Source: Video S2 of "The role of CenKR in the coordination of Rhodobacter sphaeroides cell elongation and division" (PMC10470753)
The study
The authors raise the activity of CenKR, a two-component system (sensor kinase CenK, response regulator CenR) that controls cell envelope genes in the bacterium Rhodobacter sphaeroides. They do this by expressing cenK from an IPTG-inducible plasmid (pIND5-cenK), and examine cell shape, the envelope, division proteins and peptidoglycan (cell wall) synthesis.

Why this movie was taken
It is the pulse-chase of cell wall label in cells overexpressing cenK; a companion movie shows wild type. Cells were incubated for 1 h with RADA, a fluorescent D-amino acid built into peptidoglycan, then washed and grown under an agarose pad with medium, kanamycin and 10 µM IPTG. Grey signal is RADA: wall present during the pulse is labelled, wall made afterwards is not. Single panel, fluorescence only. One frame every 45 min, 12 frames, printed clock 00h00m to 08h15m. Scale bar 5 µm (lower right); the line above the clock appears to be a time progress bar.

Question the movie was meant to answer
Where along the cells, and when, does the RADA label change during growth after the dye is removed?

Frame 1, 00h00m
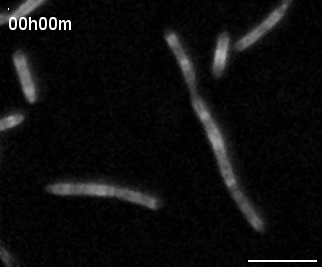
Each cell is enclosed by a peptidoglycan sacculus, which it can lengthen only by cutting old strands and inserting new ones. R. sphaeroides normally inserts much of its new wall near midcell, first to elongate and then to constrict and build two new poles. CenK is thought to activate CenR by phosphorylation, and CenR in turn adjusts envelope genes, so extra CenK should disturb the balance between elongation and division. Because RADA is covalently built into wall made during the pulse, the chase works by subtraction: zones of new synthesis should darken, while inert wall should keep its label.

At the start of the chase, the cells carry label along their whole length, poles included, so the one-hour pulse marked the sidewall broadly rather than a single septal band. Brighter patches and faint cross-bands suggest uneven incorporation, though out-of-focus light makes fine differences uncertain. Cell length varies widely: some rods are about 3–4 µm, one gently curved cell is about 8 µm, and one filament is nearly 16 µm. The filament has a narrow, dim stretch about a third of the way along, possibly an off-centre constriction or a junction between two cells. Such lengths fit elongation continuing while division lags, but a single frame cannot show that.

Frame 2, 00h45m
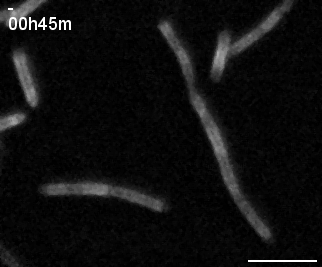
The cells keep inserting unlabelled wall and elongating, but none visibly divides. The filament grows from about 16 to 17.5 µm, the curved cell from roughly 8.4 to 9.5 µm, and the short rods by a similar 10–15%, so growth appears roughly proportional to length. The filament's arms on either side of the narrow stretch each lengthen by about a tenth. A single growth site at that narrowing would not readily explain this; several sites or dispersed insertion would.

RADA fades along the filament without leaving a clear dark band, and its bright patches soften. Dilution by scattered new wall probably contributes, though bleaching or a focus shift could add to the fading. The curved cell instead shows a sharper step near midcell, with one side brighter, hinting at more localized insertion or a boundary between wall of different ages. The short rod near the filament keeps a bright middle and dimmer ends; tilt could explain that. The narrowing persists without separation, so whether it is constricting remains unresolved.

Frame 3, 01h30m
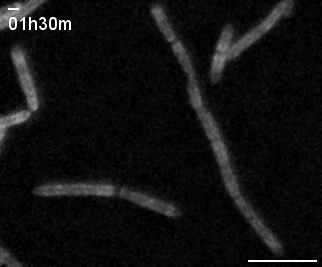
The cells now concentrate recent wall synthesis in narrow zones, in short and long cells alike. A RADA-poor gap crosses the curved cell at the earlier brightness step while both flanks keep their label, so unlabelled septal wall is likelier than a mere age boundary. The short rod near the filament shows the same change: its bright middle is split by a thin RADA-poor band with brighter wall on either side, which argues against tilt. The isolated rod has a shallower dip about a third of the way along. The curved cell's halves stay end to end at a slight angle, so membrane label or phase contrast would be needed to tell a septum from finished separation.

The filament lengthens again, from about 17.5 to 20 µm, without coming apart. A thin dim notch appears about 2.5 µm from one end, the older narrow stretch persists, and fainter breaks in the label lie about 8 µm along and near 15 µm. These may be several potential division sites, or joints between cells already in a chain, with elongation outpacing separation. Between them RADA falls without further bands, consistent with some dispersed insertion.

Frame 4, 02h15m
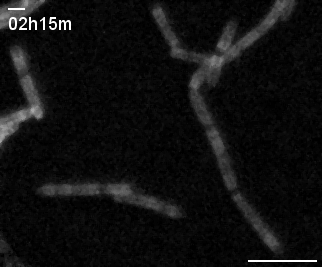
The curved cell has finished dividing: its two daughters now slide past each other and overlap by about 1.5 µm where the RADA-poor gap was, so that gap was septal wall that has since split. Their outer poles barely move, so continued elongation probably forces the new poles side by side. The short rod near the filament is probably separating too: its mid-cell band has widened into a dark gap between two rounded, brighter ends.

The filament folds at three points, the notch, close to the older narrow stretch and the faint break about 8 µm along, so its segments zigzag and overlap while its two ends stay put. Continued growth between nearly stationary ends would buckle it at weak joints, so these are probably late or completed septa. Division looks delayed relative to length and then happens at several sites, though overlap hides whether the pieces are free.

Two RADA-poor cross-bands stand out in the filament's long remainder, where the one nearer the far tip deepens at an earlier faint break. A new band crosses the longer daughter, and the isolated rod's shallow dip becomes a distinct band. These probably mark zones of local synthesis. Between bands the sidewall keeps its label but is dimmer, consistent with dispersed insertion plus some bleaching.

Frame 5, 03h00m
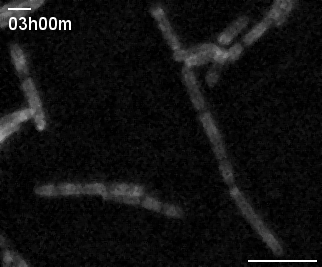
The cells keep adding wall locally and splitting septa, now at more than one site per cell. In the daughters of the curved cell, labelled segments alternate with several RADA-poor cross-bands. The daughters' overlap grows from roughly 1.5 to 3 µm while their outer poles barely move, so they are still elongating and slipping past each other.

The filament's long remainder lengthens by about a tenth and gains another dim band between the two older ones, suggesting new sites start before earlier ones separate. Its folded middle shifts and packs more tightly, again consistent with growth pushing against flexible, probably completed joints.

The short rod crossing the filament is now clearly two cells: the upper half has swung aside with a rounded, still-labelled new pole, while the lower half stays behind. The longer rod beside it gains its own RADA-poor gap near its inner end. In the isolated rod, the cross-band widens and sits about a third along, so if it becomes a division, it will be unequal. Labelled segments persist between bands, supporting zonal insertion over purely dispersed growth.

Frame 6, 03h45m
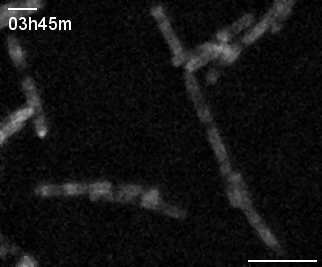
The cells keep building wall in zones, and more septa split. The filament's long remainder parts at its oldest cross-band: the pieces on either side now lie side by side for about 2.5 µm while the far tip barely moves. At the notch, the filament's short end piece now ends in a rounded tip that projects past the fold, with a dark line between it and the next segment, so it has probably separated too. As in the curved cell, new poles slip past each other, so at least some of these bands are division sites. This supports delayed, multi-site division rather than a complete block.

The curved cell's daughters extend their overlap from about 3 to 5 µm, with outer poles nearly fixed, so both are still elongating. In the longer daughter, RADA-poor zones widen between compact labelled segments, suggesting that insertion there adds length rather than only a thin septum. The brightest patches lie in the overlap, where two labelled walls add together.

The isolated rod grows by about a sixth as its RADA-poor band broadens, though separation is unclear. Its far pole stays bright while the neighbouring sidewall dims, consistent with inert polar wall.

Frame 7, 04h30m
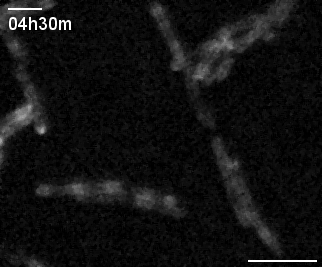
The cells keep lengthening between old wall segments, and the filament's remainder now shows a second break. The faint cross-band in its upper piece has become a nearly unlabelled gap about 0.8 µm wide, with the two ends slightly offset. This is either a finished split or new septal wall too poor in RADA to see. Farther down, the pieces that parted earlier slide on, their overlap growing from about 2.5 to nearly 5 µm while the far tip barely moves. The stretch above the gap dims markedly, probably from dilution by new wall, though defocus could contribute.

In the longer daughter of the curved cell, labelled patches move apart from roughly 2 to 2.4 µm while its outer pole stays put. That supports insertion between discrete segments of old wall rather than uniform stretching.

The folded middle rearranges again, with short pieces now side by side, as expected of growing, jointed or separate cells. The isolated rod keeps its bright pole, consistent with inert polar wall.

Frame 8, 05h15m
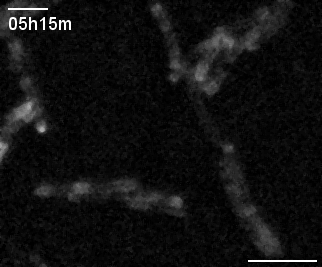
Old wall is now confined increasingly to poles and short sidewall segments as unlabelled wall expands between them. The isolated rod shows this best: its far pole keeps a compact RADA cap, while the wall joining it to the body has nearly lost its signal. A similar cap appears at the inner tip of the filament's short end piece, the tip that slid past the fold, where a narrow RADA-poor band sets it off. That piece has lengthened from about 5 to nearly 6 µm with its outer end almost still. This cap lies at a pole made by recent division, so old wall can be left next to a new septum too. Bleaching would dim caps and sidewall together, so the contrast favours inert polar wall, although a curved end also concentrates signal.

In the curved cell's longer daughter, the second and third labelled segments separate from about 2.4 to 3.4 µm, while the first and second separate only from about 2.3 to 2.6 µm. This points to uneven insertion between segments, though the sister's overlap blurs the third.

In the filament's remainder, the upper piece fades almost to background, and its gap gives way to faint wall meeting a bright spot, probably a neighbour's pole. The lower pieces overlap farther, from nearly 5 to roughly 7 µm. This fits a completed split followed by elongation and sliding, though overlap hides which pole is whose.

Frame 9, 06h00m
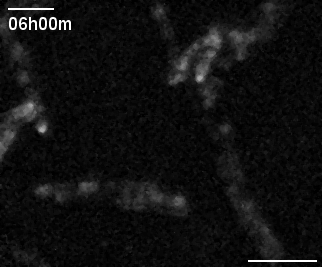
The cells keep elongating, and the remaining RADA behaves as fixed markers on old wall. In the curved cell's longer daughter, the outer-pole patch stays put while the next labelled segment moves about 0.4 µm away, so the wall between them is still expanding. A fainter patch now lies between them, slightly to one side. It is probably the other daughter's pole sliding farther along.

In the filament's remainder, the bright spot advances about 1.4 µm toward the fold while the far tip barely moves. This strengthens the reading of the spot as the lower piece's pole, pushed outward by growth. The upper piece is almost lost in background, so dilution, defocus and displacement cannot be separated.

The folded middle opens into side-by-side arms of alternating labelled and RADA-poor segments, as expected from jointed or divided cells with zonal synthesis. The filament's end piece fades along its sidewall, and its capped inner tip now lines up with one of these arms, so overlap leaves unclear which cell owns that cap. The isolated rod's cap stays compact and bright, again favouring inert polar wall.

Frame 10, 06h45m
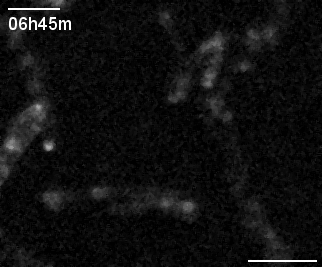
The cells are still elongating by inserting unlabelled wall between fixed pieces of old wall. In the isolated rod, the capped pole moves about 0.5 µm farther from the nearest labelled sidewall patch, so the zone behind the cap is lengthening. That patch and the next stay about 1.9–2 µm apart, but they lie on either side of the RADA-poor band formed hours ago and may belong to two separate daughters, so their spacing cannot show whether wall growth has stopped there. The cap stays compact and bright, as expected if little old wall there is replaced. (The whole field shifts slightly, so I judge spacing between marks.)

One arm of the folded middle does the same: its labelled ends separate by about 0.7 µm as the RADA-poor wall between them widens, if both ends belong to one cell.

In the filament's remainder, the lower piece's pole advances roughly another 1.4 µm and now reaches the fold. The faint patch in the curved cell's longer daughter merges with the outer-pole patch, supporting its reading as the other daughter's sliding pole. Sidewall signal falls further nearly everywhere, probably through dilution plus bleaching or defocus; no new split is clear.

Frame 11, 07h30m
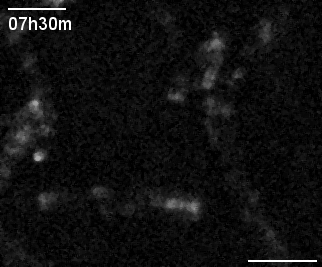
The cells go on adding unlabelled wall between preserved pieces of old wall, and crowding now shifts their positions as well. In the curved cell's longer daughter, the outer-pole patch and the next labelled segment separate from about 3.5 to 3.9 µm, continuing the steady widening of that zone. RADA brightens at the opposite end of the pair, where two patches nearly join. With no free dye left, this probably reflects overlapping labelled walls or better focus, not new labelling.

The isolated rod's capped pole swings about 1 µm toward the neighbouring cells at the field's edge, whose labelled patches also rearrange and spread. Contact among growing cells probably drives this, although overlap hides whether any have divided. The cap stays compact, again fitting inert polar wall.

In the folded middle, the brightest segments keep their spacing, so old wall is not stretching there, while intervening sidewall dims. The filament's remainder is almost lost in background, too faint to judge new splits.

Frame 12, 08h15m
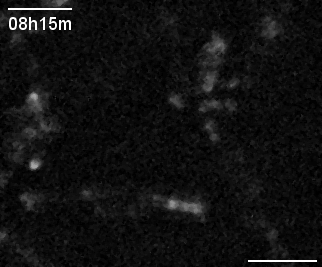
The cells are still elongating at the end of the chase, and the remaining RADA marks pieces of old wall carried apart by unlabelled growth. In the curved cell's longer daughter, the outer-pole patch and next segment separate only slightly, from about 3.9 to 4.2 µm, but both move outward, by roughly 1 and 0.8 µm, while the bright overlap at the pair's opposite end stays put. The outer pole, nearly fixed earlier, is now being pushed out, probably by growth or sliding between that segment and the overlap.

At the field's edge, the compact cap and the bright patch across the cluster separate from about 3.9 to 5 µm as the labelled wall between them dims. Crowding hides whether one cell spans both. The folded middle's brightest segments again keep their spacing.

No new split is clear. After eight hours, label survives mainly at some poles and in short segments, supporting zonal synthesis at several sites and delayed, not blocked, division; comparison with wild type must show what cenK changes.

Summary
Rods enlarge by inserting new peptidoglycan into an existing sacculus. RADA marks wall made during the pulse, so new insertion appears as loss of label. At 00h00m the cells, including a filament of nearly 16 µm, carry label along their whole length. By 01h30m the filament is about 20 µm long, and RADA-poor bands, probably septal wall, cross the curved cell and a short rod near midcell. At 02h15m the curved cell's daughters slide past each other, while the filament folds at three narrow joints. The short rod's halves have parted by 03h00m, the filament's remainder by 03h45m, and a further gap opens at 04h30m, so at least some bands are division sites. From 04h30m to 08h15m labelled pieces move apart as unlabelled wall expands between them; in one daughter the spacing grows from about 2 to 4 µm. By the end, label survives in short segments and some poles. Division therefore looks multi-site and late relative to length, not blocked. CenK probably contributes: a phosphomimetic CenR also gives longer, filamentous cells (PMC9275681).

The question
Partly answered. RADA is lost first in narrow bands: near midcell in the curved cell and a short rod (01h30m), then at several positions along the filament, the daughters and another short rod (01h30m–03h00m). These zones broaden from 03h45m, leaving discrete old-wall segments that separate through 08h15m. In the companion wild-type movie, cells about 2–3.5 µm long lose label at one midcell zone at broadly similar times (01h30m–03h00m), and by 06h00m–07h30m label remains chiefly as caps at poles. Here long cells instead have several zones, leaving labelled segments away from poles as well. Label also dims between bands, so dispersed insertion may accompany zonal growth. Dilution alone would conserve each cell's total label, yet the curved pair's summed signal falls by about 40%, so bleaching, defocus or wall turnover also acts; signal falls in wild type too. Background noise more than doubles, so display gain may have risen and absolute brightness is unreliable. Overlap and the 45-minute interval limit the later reading, and without membrane or phase images septa cannot always be told from finished splits.

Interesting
1. Growing cells fold at joints (02h15m) and their new poles slide past each other. The joints may be chained cells with separated cytoplasm but incompletely split envelopes. Folding is clear; chaining is a moderate-confidence guess. Cytoplasmic GFP photobleaching plus inner- and outer-membrane markers would test it.

2. Poles differ in label retention: one rod keeps a compact bright cap to 08h15m, whereas the filament's outer tips nearly disappear. Pole age or wall turnover could differ, but so could focus. Confidence is low. Z-stacks with lineage tracking and sequential differently coloured D-amino acids would test it.

3. Neighbouring zones in one cell may grow at different rates: from 04h30m to 05h15m in the longer daughter, the second and third labelled segments separate by about 1 µm, the first and second by about 0.3 µm. Overlap with the sister keeps confidence low. Short pulses alongside tagged FtsZ and MreB would show whether active zones recruit either protein.

